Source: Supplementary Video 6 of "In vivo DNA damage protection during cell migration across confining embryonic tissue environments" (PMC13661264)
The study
The authors film neural crest cells migrating through different tissues of living zebrafish embryos, measure the space available to the cells and the shape of their nuclei, and alter the surrounding tissue genetically or with a laser.

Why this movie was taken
It belongs to a test in which part of the presomitic mesoderm that forms mid-trunk somites was removed with a pulsed infrared laser at about 15 h post fertilization, sparing the premigratory neural crest, neural tube and notochord. Filming began around 2 h later. Embryos carry sox10:mG, which labels neural crest membranes and nuclei; only nuclei are shown here (white/grey), as maximum projections. Left panel ("control ss"): adjacent region with intact somites. Right panel ("abl ss"): ablated region. Anterior is left, dorsal up. Stacks in this study were usually taken every 3 min; the printed clock is h:min:s and reads 06:02:50 at the end. Scale bar 10 µm. The movie opens with a title card.

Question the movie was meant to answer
What shapes do trunk neural crest nuclei have before and after cells enter the migratory region, with the neighbouring somite tissue intact or removed?

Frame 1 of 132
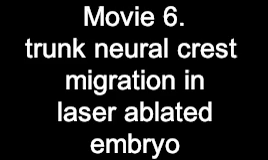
Trunk neural crest cells arise along the dorsal neural tube and, in zebrafish, many leave it by a medial route, squeezing ventrally between the neural tube and notochord on one side and the somites on the other. From other work, a leader cell typically heads each chain, with followers behind, and the cells give rise to sensory and sympathetic neurons, Schwann cells and pigment cells. The nucleus is usually the largest and stiffest organelle, so a passage narrower than the nucleus should force it to elongate or indent, while the lamina and chromatin resist and actomyosin pulls or pushes it through.

The experiment removes one wall of that passage. Ablating presomitic mesoderm before somites form should leave the crest with more room beside an intact neural tube and notochord, and nuclear shape can then report how confined the cells are. Somites also supply guidance cues, matrix and adhesive surface, however, so changed shape or routes after ablation would not by themselves prove a purely mechanical effect; the adjacent intact region controls for stage and embryo.

This frame is only the title card, naming trunk crest migration in a laser-ablated embryo. No nuclei are visible, so their starting shapes and positions cannot yet be judged.

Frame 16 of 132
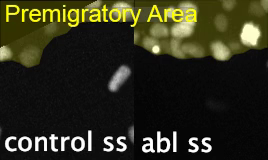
Neural crest cells in both regions still sit largely along the dorsal neural tube. Their nuclei there are mostly round to oval, tilted various ways and crowded together beside the ablated tissue, which suggests little consistent squeezing before migration. Beside intact somites, one cell has already entered the migratory region, and its nucleus is a straight-sided rod, roughly two to three times longer than wide and lying obliquely. That shape fits compression between somite and neural tube, although active stretching by the cell's own cytoskeleton could contribute, and a projection hides the nucleus's depth.

Beside the ablated somites the migratory region holds only a very faint elongated signal, too weak to read as a nuclear shape. One intensely bright, ragged-edged nucleus there may hold condensed mitotic chromatin, and a small bright sphere is probably a pyknotic fragment; neither is proven by a single image. These are the first nuclei shown, so no shape change on entry has yet been witnessed.

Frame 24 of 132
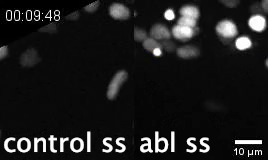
A premigratory crest cell beside the ablated somites divides, confirming that the ragged, intensely bright nucleus was mitotic rather than dying. Its condensed chromatin has already split into two compact masses about 7 µm apart by 3:16, and these move slightly further apart and round up by 9:48, as expected from anaphase into telophase. Crest cells can therefore still complete chromosome segregation after ablation. These small, round daughter nuclei reflect chromatin compaction, so their shape should not yet be read as a response to extra space. Neighbouring premigratory nuclei also shift and remain round to oval, while the migratory region there gains no clear nucleus.

Beside intact somites, the nucleus already in the migratory region becomes slightly longer, thinner and gently curved, and turns closer to dorsoventral as it shifts a little ventrally. That it bends within minutes shows it is deformable, probably conforming to a narrow, curved passage, although uneven cytoskeletal pulling or a tilt in depth could give a similar outline.

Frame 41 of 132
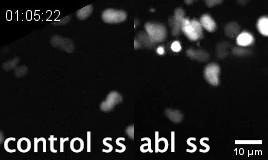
Crest cells beside the ablated somites now enter the migratory region with broad nuclei. One round nucleus at the lower edge of the premigratory group at about 55 min lies fully below it by 65 min as a short, blunt bean tapering ventrally. It probably came from the bright pair just posterior, though crowding leaves its origin uncertain. The faint signal further ventrally probably shifts about 15 µm anteriorly and by 39 min is readable as a round to oval nucleus. At 55 min it narrows and puts out a small ventral lobe, and by 58 min it lies about 8 µm further ventrally, compact again, so a nucleus here can also send a thin part ahead of its bulk. Entry without a sustained rod shape fits lower lateral pressure, but does not exclude altered adhesion or cues.

Beside intact somites, the rod-shaped nucleus moves about 8 µm ventrally by 45 min, gaining a waist between two lobes from about 42 min. It then backs up 3-4 µm by 58 min, shortening and widening, and is waisted again at 65 min. Its cell may be pushing it into a local narrowing that it does not yet clear, although folding or tilt could look similar. Dimmer nuclei further dorsal also elongate; one becomes two lobes or separate bodies, so constriction, division and overlap remain possible. Confinement thus seems to produce changing deformations rather than a fixed rod.

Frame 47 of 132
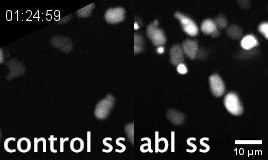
Two crest cells now move one behind the other beside the ablated somites, and their nuclei deform briefly, then recover. The bean-shaped nucleus narrows to a ventrally tapered crescent at 1:08. By 1:11 it has probably become the bright, rounded nucleus about 8 µm further on, which then pauses and lengthens into an oval. An elongated follower with a small trailing nub appears behind it at the same time, probably from the premigratory group, though a swap of identities within this one interval is possible. It closes on the leader, tapers dorsally, then becomes oval. Since the ventral and premigratory nuclei also taper, removing the somite does not abolish deformation; cytoskeletal pulling or remaining local obstacles may cause it.

Beside intact somites, the waisted nucleus stays bilobed through 1:21, advancing only about 3 µm. At 1:25 most of its area lies ventrally, with a small dorsal nub, as expected if it is slowly passing a constriction. The paired dim bodies nearby merge into one notched outline, favouring lobes or overlap over division.

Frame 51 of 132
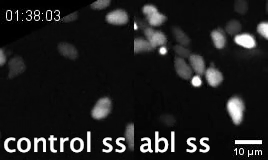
Beside the ablated somites, crest cells advance unevenly: the follower backs off while the leader edges on. The follower's nucleus shifts about 3 µm dorsally and changes from oval to nearly round, with a small dorsal nub, as the leader moves some 2-3 µm ventrally and tapers at its front. This separation after close approach could reflect contact repulsion, known among crest cells in other work, but without membranes contact itself is unproven. Dorsal to them, two dimmer oval nuclei move about 6 µm obliquely ventrally without becoming rods, and further faint nuclei appear behind. The bright sphere travels with them, so, if it is pyknotic, a crest cell may be carrying or have engulfed it. The faint ventral nucleus fades, perhaps by leaving the imaged depth.

Beside intact somites, the migrating nucleus loses its dorsal nub by 1:31 and becomes a smooth oval with little net advance. It has thus recovered from its indentation, consistent with clearing a constriction and with elastic recoil, though relaxed cytoskeletal force could do the same. Its present shape resembles those beside the ablation, so confinement there looks local or intermittent.

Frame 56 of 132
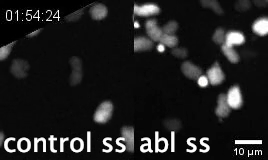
Beside the ablated somites, a trailing crest cell overtakes both cells ahead, so leader and follower positions are not fixed here. Its dimmer nucleus travels about 16 µm ventrally in the first 10 min. It narrows into a rod about three times longer than wide while slipping past the stalled follower, returns to an oval within one interval, and is nearly round beside the leader. By 1:54 it lies ventral to the leader, irregular and lobed, while the leader backs up about 5 µm dorsally. Neighbouring cells or fast cytoskeletal pulling can therefore probably deform a nucleus without the somite, but only briefly. The bright sphere stays with the slower dim nucleus, weakening the idea that both cells carried it.

Beside intact somites, a second nucleus moves about 7-8 µm ventrally, with one reversal, and stretches from oval into a slender, waisted form aligned dorsoventrally. This repeats the first cell's entry deformation, consistent with a shared tight passage. That first nucleus stays oval and barely advances.

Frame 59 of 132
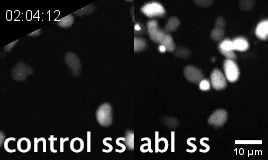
Beside the ablated somites, the former leader turns back and migrates dorsally while the cell that overtook it takes the front. The former leader's nucleus holds position at 1:57 but sharpens into a dorsally pointing taper, then travels about 10 µm dorsally over two intervals, passing through a blunt rod about twice as long as wide before returning to an oval beside the stalled follower. Because the taper precedes this fast movement and points along it, cytoskeletal pulling on the nucleus is a likely cause, though unseen neighbours could also squeeze it. The new front nucleus moves about 4-5 µm ventrally and loses its lobes, becoming a smooth oval. Their separation after close approach could again be contact repulsion, or weak directional guidance without the somite.

Beside intact somites, the second nucleus loses its waist and retreats about 3-4 µm, but remains elongated, so its entry is reversible too. The first nucleus barely advances and becomes slightly bean-shaped, showing that its recovery to an oval was not final.

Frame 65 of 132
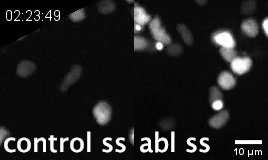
A crest cell beside intact somites enters a tight spot and stalls there. Between 2:04 and 2:07 its nucleus, the second to enter, changes from oval to a dumbbell with a narrow waist. It keeps two lobes for at least 13 min, then becomes a tapered rod at 2:23 as its ventral end draws slightly back. The ventral lobe probably pushed through a narrowing that the rest did not clear, although cytoskeletal squeezing could also make the waist. The first nucleus rounds up with little advance, so deformation remains local. Another nucleus, partly in view at the posteroventral edge, turns abruptly bright and ragged from 2:04 to 2:07 and becomes more compact, as chromatin does when it condenses for mitosis.

Beside the ablated somites, cells rearrange into a looser chain. The dim nucleus with the bright sphere travels about 10 µm, mostly after 2:14, narrowing to a blunt oval and stopping behind the front cell. The sphere keeps to its leading end, strengthening the case that this cell carries it. The two cells it passes edge posteriorly; one nucleus becomes round, the other notched where neighbours crowd it. Deformation persists here, but no migrating nucleus forms a sustained dumbbell.

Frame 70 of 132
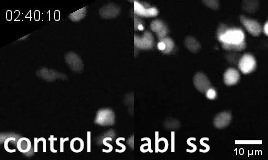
A crest cell beside intact somites threads its nucleus into a narrow space thin part first. From 2:27 the dim, round nucleus anterior to the second one pushes out a posterior nub, which by 2:36 is a slender process about 8 µm long. By 2:40 the main body has shifted posteriorly and the process has shortened, so the process was probably the leading part, with the bulk following. Cytoskeletal pulling could draw it out too. The second nucleus recovers instead, widening from tapered rod to oval as it backs about 6 µm dorsally, consistent with release from its tight spot. At the posteroventral edge the condensed nucleus gives way at 2:27 to two compact bright bodies about 7 µm apart. One moves in beside the first nucleus, then swells and dims by 2:36, like a daughter nucleus decondensing, so a crest cell probably divides beside intact somites as well.

Beside the ablated somites, the sphere-bearing cell retreats about 6-7 µm, mainly between 2:33 and 2:36, with its nucleus still a broad oval. The sphere now trails, so it travels with this cell without marking its front. The other migrating nuclei stay compact, without comparable slender processes.

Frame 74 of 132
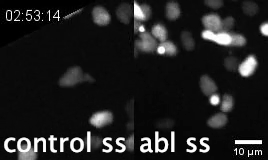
A crest cell beside intact somites completes the passage it began thin part first. By 2:43 its nucleus is a slender rod with the bulk now at the posterior end and a thin tail behind, which supports the reading that the process led. The tail shortens by 2:46 and a new posterior point forms. Meanwhile the second nucleus briefly becomes a ventrally notched crescent as the two meet, and by 2:53 they form one outline, so neighbours may indent each other, although overlap in depth is possible. The first nucleus extends a bent, knob-ended process posteriorly, then regains a smooth oval, probably probing and leaving a gap, unless a second nucleus passed behind it.

Beside the ablated somites, a stalled cell's nucleus tapers ventrally at 2:50, then probably moves about 8 µm by 2:53 to join the front cell as a narrower oval. Again taper precedes movement, favouring cytoskeletal pulling. In the dorsal group, a bright nucleus stretches anteriorly into a necked shape, so strong deformation can occur there without somites, though two overlapping nuclei remain possible.

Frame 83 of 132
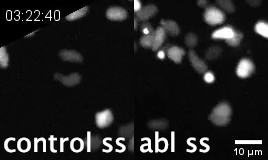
Beside intact somites, two crest cells separate and one reverses. The merged outline splits into two nuclei by 2:56, so it was overlap or close contact. The dorsal nucleus settles into a short rod lying anteroposteriorly. The ventral one carries a nub dorsally and posteriorly, hooked by 3:09, then moves about 5-6 µm that way after 3:12, ending as a crescent with a nub behind. Again the thin part leads, as expected if a cell draws its nucleus through a tight gap. The first nucleus carries a small ventral lobe from about 3:00 to 3:16, then becomes compact without clear advance, perhaps a failed entry.

Beside the ablated somites, the sphere-bearing nucleus stays oval until 3:16, then by 3:22 retreats about 7 µm dorsally as a rod nearly three times longer than wide. Another labelled nucleus abuts it at 3:19, and at 3:22 neighbours meet its dorsal end and lie within about 1-2 µm of its sides. It may therefore be squeezed between crest cells as it rejoins them, although cytoskeletal pulling during the retreat would fit too. The two front nuclei come to overlap in one broad outline, probably because there is room to lie abreast. The necked dorsal nucleus stays elongated as one unit until 3:16, favouring a single nucleus, then shortens into a wedge.

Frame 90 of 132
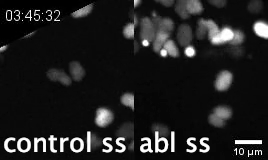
Beside the ablated somites, one crest cell abandons its migration while another enters. The sphere-bearing cell withdraws about 11 µm to the dorsal group. Its nucleus is longest and straightest at 3:29, when it lies between two labelled nuclei only about 1 µm away, and is a broad oval by 3:39, once it slows. Squeezing past neighbours therefore explains the rod as well as cytoskeletal pulling does. A bright nucleus meanwhile moves about 9 µm ventrally and anteriorly, fastest between 3:29 and 3:36, yet stays round to broadly oval, as expected with spare room. The front pair resolves into two nuclei lying abreast, confirming overlap. In the crowded dorsal group, a round nucleus probably becomes a bent strap by 3:45, so crowding can deform nuclei without somites, though overlap could mimic this.

Beside intact somites, the dorsal rod turns dorsoventrally, bends, and advances about 6 µm as an oval past its neighbour. That neighbour's nucleus folds, then shifts anteriorly with a waist, probably indented as the two share a tight space. The first nucleus stays compact and stalled, while another bright nucleus arrives just posterior to it.

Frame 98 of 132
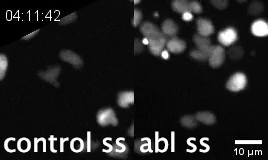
Beside intact somites, two crest cells trade places, and one nucleus probably squeezes through a very narrow gap to do it. The anterior nucleus sends up a dorsal spike at 3:52, becomes a dumbbell with a thread-like waist at 3:55, and by 3:58 is a single oval dorsal to its neighbour, favouring constriction over division. The neighbour slips ventrally, then moves anteriorly about 7 µm, becoming bilobed and finally three-pointed, as if pulled or pressed from several sides. The first nucleus grows a ventral-posterior lobe with little advance, perhaps another failed entry.

Beside the ablated somites, the bright migrating nucleus turns posteriorly by about 5 µm, mostly after 4:01, staying round to broadly oval. The front pair overlaps again, then spreads anteriorly as two blunt ovals, so space seems to permit sideways wandering, though lost guidance could too. The sphere continues dorsally, suggesting further withdrawal of its cell. In the dorsal group, the bent strap is a broad oval by 3:48, so its bending was transient or overlap; another nucleus tapers ventrally at 4:01, then emerges as an oval at the group's ventral edge.

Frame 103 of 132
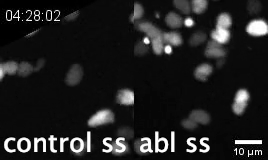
Beside intact somites, a crest cell draws its nucleus through a probable tight gap by the same thin-part-first sequence. The three-pointed nucleus flattens at 4:18, and by 4:21 it is a dumbbell about 12 µm long with a small anterior lobe. By 4:25 most of its bulk lies anteriorly, leaving a hooked tail. This net shift of about 9 µm fits nuclear material being pulled or squeezed through a narrowing. Another nucleus then appears anterior to it. The more dorsal nucleus turns dorsoventral, becomes a slightly waisted rod and moves about 6 µm ventrally, ending oval. The first nucleus loses its lobe and tapers anteroventrally, with little advance.

Beside the ablated somites, another cell leaves the dorsal group, moving about 7 µm ventrally and anteriorly with a compact, only mildly tapered nucleus. The bright nucleus advances a similar distance ventrally, fastest after 4:21, and becomes a blunt, shallowly waisted form twice as long as wide. Elongation again accompanies movement, so nuclei still deform without the somite, though none here thins as far as the dumbbell on the intact side. In the crowded dorsal group, one nucleus waists and its bright neighbour notches, probably indenting each other, though overlap is possible.

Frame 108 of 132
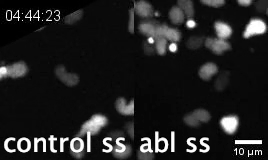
Beside the ablated somites, two crest cells advance ventrally. The bright nucleus travels about 9-10 µm, losing its waist by 4:34 and becoming compact, blunt-edged and much brighter as it slows after 4:37. Its shape recovers as movement eases, but the brightening could also mean chromatin condensation before division, or a change in depth. A dim nucleus emerges from beneath the dorsal group as a rod two to three times longer than wide, slips past a stalled neighbour, then widens into an oval by 4:44. Neighbours or cytoskeletal pulling can thus still elongate a nucleus briefly.

Beside intact somites, several nuclei bend or indent at once. The most anterior one draws in its hooked tail, as expected once the bulk has passed. The dorsal oval becomes a bent crescent with little advance, and a posterior nucleus develops a deep notch, perhaps folding around an obstacle. The first nucleus, long stalled, moves about 3-4 µm anteroventrally and narrows at its front by 4:44, probably starting another thin-part-first entry.

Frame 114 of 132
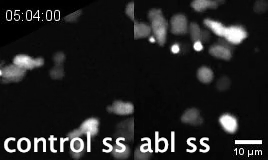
Beside intact somites, crest nuclei keep changing shape with little net travel, as expected of cells probing tight passages. The dorsal crescent becomes three-pointed by 4:51, then a dorsoventral dumbbell by 5:01, while backing about 5 µm dorsally and anteriorly, so retreat deforms a nucleus too. The posterior nucleus unfolds its notch by 5:01, then extends an anterior nub, showing that such folds are reversible. The first nucleus gains a waist behind its narrow front as it creeps forward, supporting slow thin-part-first entry. A bright nucleus appears at the anterior side at 5:01 and soon puts out a posterior nub.

Beside the ablated somites, the migrating nuclei remain compact; one flattens on the side facing its neighbour, then rounds up. The intensely bright ventral nucleus has not divided, so mitosis remains unproven. In the dorsal group, a bright nucleus stretches into a waisted rod by 4:54, then shifts anteriorly against its neighbour. Their merged outline reaches about 20 µm, so overlap obscures individual shapes, but this strong elongation again shows that removing somites does not prevent deformation there.

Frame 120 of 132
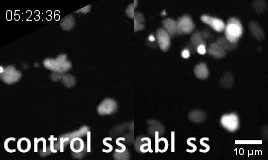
Beside intact somites, crest cells complete several tight passages. The posterior nucleus moves about 5 µm anteriorly: its leading nub becomes one end of a dumbbell, holds most of the bulk by 5:10, and is a smooth oval by 5:13. The long-stalled first nucleus keeps its bulk dorsally until about 5:17, then becomes a slender strap about 20 µm long as material shifts anteroventrally. Such thinning fits slow threading through a narrow gap, with cytoskeletal pulling probably supplying force. The bright nucleus also follows its nub, travelling about 12 µm posteriorly, but ends three-lobed over a dim, bilobed neighbour. A few faint beads become visible behind it from about 5:13; they could be nuclear material left by the squeezed nucleus or unrelated debris.

Beside the ablated somites, the front outline separates into two dim nuclei. One is a tapered rod at 5:10 as it moves rapidly anteriorly, then broadens; the other rounds up. This fits two overlapping cells parting, without visible chromatin condensation. The merged bright dorsal outline likewise resolves into a tapered rod and a rounded nucleus by 5:17. The intensely bright ventral nucleus remains compact and undivided.

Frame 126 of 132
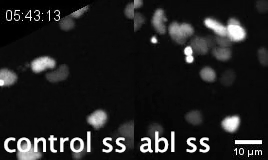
Crest cells beside intact somites finish one long passage and begin another. The first nucleus, a slender strap at 5:23, has lost its dorsal part by about 5:33, and its bulk now lies anteroventrally, about 20 µm from where it sat at 5:13, as a compact body. It is partly hidden behind the printed label, but the sequence fits completed thin-part-first threading followed by recovery. The three-lobed nucleus draws in its dorsal lobe by 5:30, straightens into a rod, then moves about 5 µm anteriorly and shortens into a bean. Its dim neighbour keeps a waist through 5:36 although a narrow gap opens between them by 5:33, then loses it at 5:39 with the two close again and bends into a crescent by 5:43. Mutual crowding therefore does not simply explain the waist; local tissue or cytoskeletal force may shape it. The posterior nucleus moves about 6 µm anteroventrally yet stays compact, so confinement is not uniform.

Beside the ablated somites, the migrating nuclei stay compact and move little; the bright ventral one remains undivided, weakening the mitosis idea. In the dorsal group, an oval nucleus thins while moving about 7 µm dorsally, then bends. Two bright spheres meet by 5:26 and stay paired, perhaps as debris held in one phagocytic cell.

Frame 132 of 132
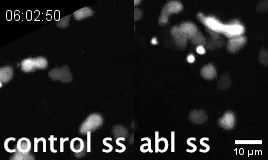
Crest cells beside intact somites are still reshaping their nuclei as the movie ends. The posterior nucleus extends a ventral nub at 5:46, broadens, then becomes a rod about twice as long as wide, moving only 2-3 µm anteroventrally. The bright bean creeps about 3 µm anteriorly and becomes a dumbbell. Its dim neighbour extends a dorsal nub while close to it at 5:49-5:53, rounds up by 5:56 as a clear gap opens, then turns bilobed although the gap remains. Local tissue or cytoskeletal force can therefore probably deform it without a touching crest nucleus.

Beside the ablated somites, migrating nuclei move little and stay compact. The bright ventral one dims without dividing, further disfavouring mitosis. The two spheres part by about 5 µm, so they were probably not held in one phagosome. In the crowded dorsal group, one nucleus hooks and another flattens against a bright neighbour.

In this embryo, losing somites thus appears to reduce sustained squeezing during migration, not nuclear deformability itself, though lost cues could contribute.

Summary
Trunk crest cells move their large nuclei ventrally from the dorsal neural tube through spaces partly bounded by somites. At the start, premigratory nuclei were mostly round to oval in both regions, while one migrating nucleus beside intact somites was already a rod. It became waisted, then oval by 1:31. A second nucleus elongated from about 1:45 and was a dumbbell from 2:07 to 2:20. Others moved thin part first (2:27-2:43, 4:18-4:25), and the first became a strap about 20 µm long around 5:20 before its bulk lay further anteroventrally by 5:33. A cell at the posteroventral edge probably divided there (2:04-2:36).

Beside ablated somites, a premigratory cell divided within the first 10 min and others entered from about 0:55 with broad nuclei. Cells overtook, spread abreast and reversed; one withdrew to the dorsal group by 3:39. In normal zebrafish trunk, leaders and followers keep their places (PMC4893160), so this looser order may reflect extra room or lost cues. Nuclei here elongated mainly during fast movement or beside neighbours and recovered quickly. Nuclei are therefore deformable in both regions, and the surroundings and probably cytoskeletal force together set their shape.

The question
The movie answers partly. Before entry, nuclei are mostly round to oval in both regions (frame 16), although few are visible on the intact side and crowded dorsal nuclei beside the ablation later bend or stretch (frames 74, 132). After entry beside intact somites, nuclei alternate between ovals and rods, dumbbells, crescents or straps (frames 16-47, 65-74, 98-103, 114-126, 132). After entry beside ablated somites, they are mostly round to broadly oval (frames 41, 51, 90, 132), with brief rods, tapers or shallow waists (frames 56, 83, 103-108). Across all frames, outlines below the premigratory group have a median length-to-width ratio of about 1.7 beside intact somites and 1.4 beside the ablation, and exceed 2 in about 35% and 9% of cases. These are repeated views of a few cells. The difference fits reduced confinement, but one embryo, few nuclei, projection overlap, unseen tissue and possible loss of somite cues prevent a firm mechanical conclusion.

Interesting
1. Beside intact somites, nuclei repeatedly extend a thin process before the bulk follows (frames 70-74, 103, 120-126), and the study's unablated mid-trunk movie shows similar leading processes. One nucleus beside the ablation also does so briefly (frames 38-39). Cells may probe gaps and then pull or squeeze the nucleus through. I am fairly confident of the sequence, less of the force. Imaging actomyosin, lamin and somite borders in 3D while acutely inhibiting myosin would test this.

2. Beside the ablation, one nucleus tapers before it moves (frames 57-59), which internal cytoskeletal pulling could explain. Another becomes a rod during retreat (frames 83-85), but labelled neighbours lie within 1-2 µm, so it may be squeezed between crest cells. Confidence in pulling is therefore low to moderate. Disrupting nucleus-cytoskeleton links only in crest cells, with surrounding tissue labelled, would separate these causes.

3. Small bright spheres, about 3-4 µm across, persist beside the ablation, and one travels with the same nucleus through advance and retreat (frames 56-90). None is fully in view beside intact somites, though a bright spot is cut off at the anterior edge late on, and they are essentially absent from the unablated mid-trunk movie. Crest cells may carry or engulf apoptotic debris. Co-movement is fairly clear, engulfment uncertain. Membrane imaging with death and phagosome markers would test it, with mock-ablated controls showing whether laser damage produces the spheres.

